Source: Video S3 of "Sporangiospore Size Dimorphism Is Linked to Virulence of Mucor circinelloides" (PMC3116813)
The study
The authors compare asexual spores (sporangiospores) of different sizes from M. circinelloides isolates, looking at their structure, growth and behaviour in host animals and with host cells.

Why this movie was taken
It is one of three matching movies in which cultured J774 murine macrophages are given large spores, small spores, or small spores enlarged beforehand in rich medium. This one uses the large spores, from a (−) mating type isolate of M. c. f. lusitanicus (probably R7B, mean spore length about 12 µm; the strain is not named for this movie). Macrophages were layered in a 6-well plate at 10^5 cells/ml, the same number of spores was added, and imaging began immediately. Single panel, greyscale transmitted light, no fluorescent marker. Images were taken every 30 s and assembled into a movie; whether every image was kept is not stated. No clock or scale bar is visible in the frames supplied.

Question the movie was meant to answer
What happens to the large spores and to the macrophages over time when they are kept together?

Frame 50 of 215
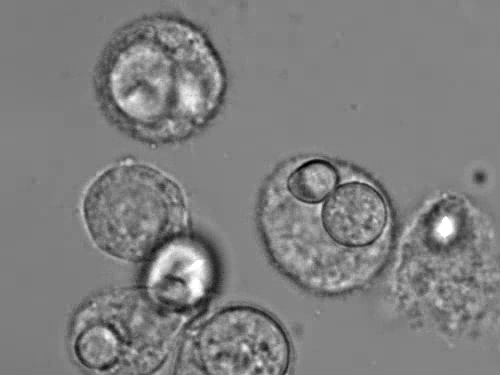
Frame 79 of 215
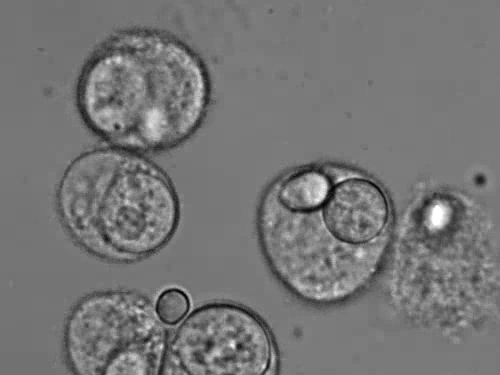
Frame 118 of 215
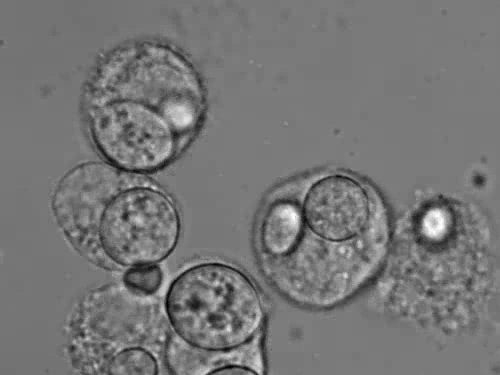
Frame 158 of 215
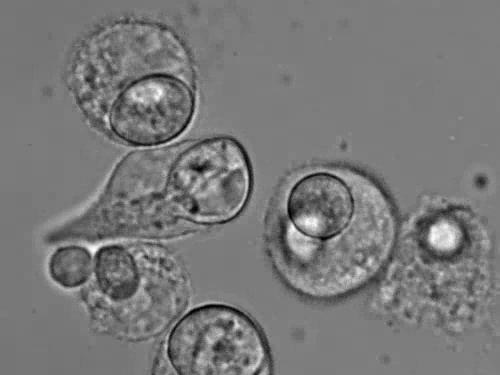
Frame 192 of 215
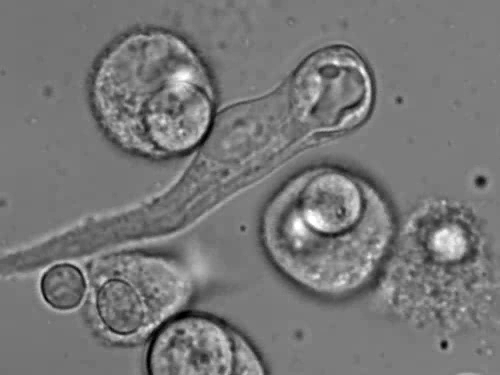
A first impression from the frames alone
Spore cargo in several separate living macrophages appears to turn the same way round. The notes treat cargo movement as local tumbling, but across the sampled frames it looks directional. In the upper macrophage the larger spore passes from the left side (frame 62) through the bottom (frame 123) to the lower right (frame 158). In the lower left macrophage the oval body goes from left to bottom to right to top and back to the left, close to a full turn. In the central macrophage the smaller spore swings from upper left of its partner, through its left, to below it. In the left-hand macrophage the spore moves from lower right to upper right. The second spore in the lower right macrophage reappears on the side this turn would predict, but it is mostly out of view. All these turns are counterclockwise as displayed. The dead cell's remnant and the fixed dark spot beside it do not turn, so the field itself is not rotating. Neighbours driving each other by contact, like gears, should turn in opposite senses, yet the touching upper and left-hand cells turn alike. Intrinsic handedness of the actin cortex, known in some other cell types, is one possible cause. Slow rolling of weakly attached round cells in a common fluid flow is at least as plausible. Few cells and sparse sampling make chance agreement possible.

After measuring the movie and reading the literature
Swallowed spores drift round cells, both ways
Fungal spores inside rounded macrophages slowly shift round the cell, counterclockwise overall in the four cells that could be followed in this movie, but one of them later reverses, two cells in a sister movie go clockwise, and the turning is barely distinguishable from a random wander.

Macrophages that have eaten large Mucor spores round up, and the spores do not stay where they entered. The first reader saw them turning the same way in several cells. Within the chosen frames this holds for the net turn of 4 of 4 measurable cells, though one turns only about 30 degrees and a fifth is out of view. In the upper cell the large spore goes from 188 degrees at frame 57 to 291 at frame 161. In the central cell the axis joining two spores turns from 139 to 225 degrees by frame 140, then stops. The lower left spore makes about a full circuit, much of it while the cell itself slides.

Several measurements go against a steady, handed rotation. The upper spore steps back three times, and the lower left one reverses by about 65 degrees after the cited window. A block sign-flip test on the best-tracked cell gives p between 0.04 and 0.21, so persistence beyond a random wander is not established.

The sister movies decide the interpretation. With enlarged spores, one cell turns its pair counterclockwise, 209 to 319 degrees. With small spores, 2 of 2 cells go clockwise: one from 125 to -25 degrees, the other from top to lower right as it changes front, later partly back. Five cells against two, with touching neighbours among them, is no evidence for intrinsic handedness.

A shared flow is not excluded in the main movie, where no tracer was measured. In S5 it is disfavoured: a loose spore moved clockwise beside a cell whose cargo went counterclockwise. In 3 of 3 cells where it could be compared, two measures of turning agree in net amount, as if contents moved together, but step-by-step agreement in the upper cell is weak (0.28), and a nucleus was followed in only one cell. A texture test of whole-interior rotation failed its dead-cell control. Whole-cell pivoting and internal movement therefore cannot be separated, and no cause was tested. Motility and repolarisation of rounded cells is my inference.

Figure 3 of the source paper uses stills from this field and says nothing of movement; Figure 2 has no macrophages. The nearest opened paper describes clockwise circulation of nucleus and cytoplasm in Caco-2 cells; macrophage phagosomes are known to rotate and to travel radially in J774 cells. What remains new is small: large spores can circle much of a rounded J774 cell, in either direction.

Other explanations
(1) Intrinsic counterclockwise chirality of the cortex: about 0.03. For: 4 of 4 S3 cells and 1 of 1 in S5. Against: 2 of 2 in S4 go clockwise, one S3 cell reverses; 5 of 7 is compatible with chance and touching neighbours may not be independent. Mirror-free display was not verified for any movie. (2) Shared fluid swirl or shear: about 0.1. For: senses agree within S3 and within S4. Against: left and upper cells in contact differ about fourfold in speed (0.31 and 1.21 deg/frame); one cell reverses alone; in S5 a loose spore moved CLOCKWISE about the upper cell, 71 to about 11-15 deg over frames 119-183, while that cell's cargo went counterclockwise; simple shear over the floor should roll cells about an in-plane axis (inference). No tracer measurement in S3, so not excluded there. (3) Whole-cell pivoting rather than internal turning: cannot tell; it is a form of motion compatible with the best explanation. The S5 loose spore gives weak evidence against a surface dragging its neighbours. (4) Purely random turning, persistent or not: about 0.2 as a separate account; p values 0.04-0.21 do not reject it firmly. (5) Focus, stage or camera artefact: about 0.02; focus cycles add scatter only. (6) Gear coupling: S3 upper and left cells share a sense, against it; the spore-free S5 neighbour could not be measured.

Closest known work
Nearest opened: PMC12387757 (passages): isolated spread Caco-2 cells whose nucleus and cytoplasm circulate clockwise at about 50 deg/h, dorsal beads turning too, actomyosin driven. Same: contents turn slowly as seen from above. Differs: epithelial, spread, consistent handedness in many cells, inhibitors used. PMC9512794 (passages): macrophage phagosomes with 1 um sensors translate and rotate, often rotating between runs. Same: moving, turning cargo in macrophages. Differs: spin of the particle, not its circling round the cell. PMC5719076 (passages): J774 phagosomes of 1-3 um carried to the nucleus. Same cell line; differs: radial transport, no circling in passages read. Not opened, abstracts only: PMC6428757, PMC10849972, PMC10942803, PMC6527183. Left as new: only that roughly 10 um spores in rounded J774 cells can circle much of the cell, in either sense.

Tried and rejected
Polar texture registration, rejected because the dead-cell control was not zero. First tracking script failed on a library argument, rerun as a check. Sign-flip persistence test: marginal or negative. S5 loose spore as a flow tracer: moved opposite to the cargo. Frames with blurred cargo were read by hand, and lower left cell angles carry errors of tens of degrees around frames 148-157. S3 lower right cell and S5 spore-free neighbour untestable. Seven literature searches; those on leukocyte handedness and rounded-cell rotation gave no direct match.

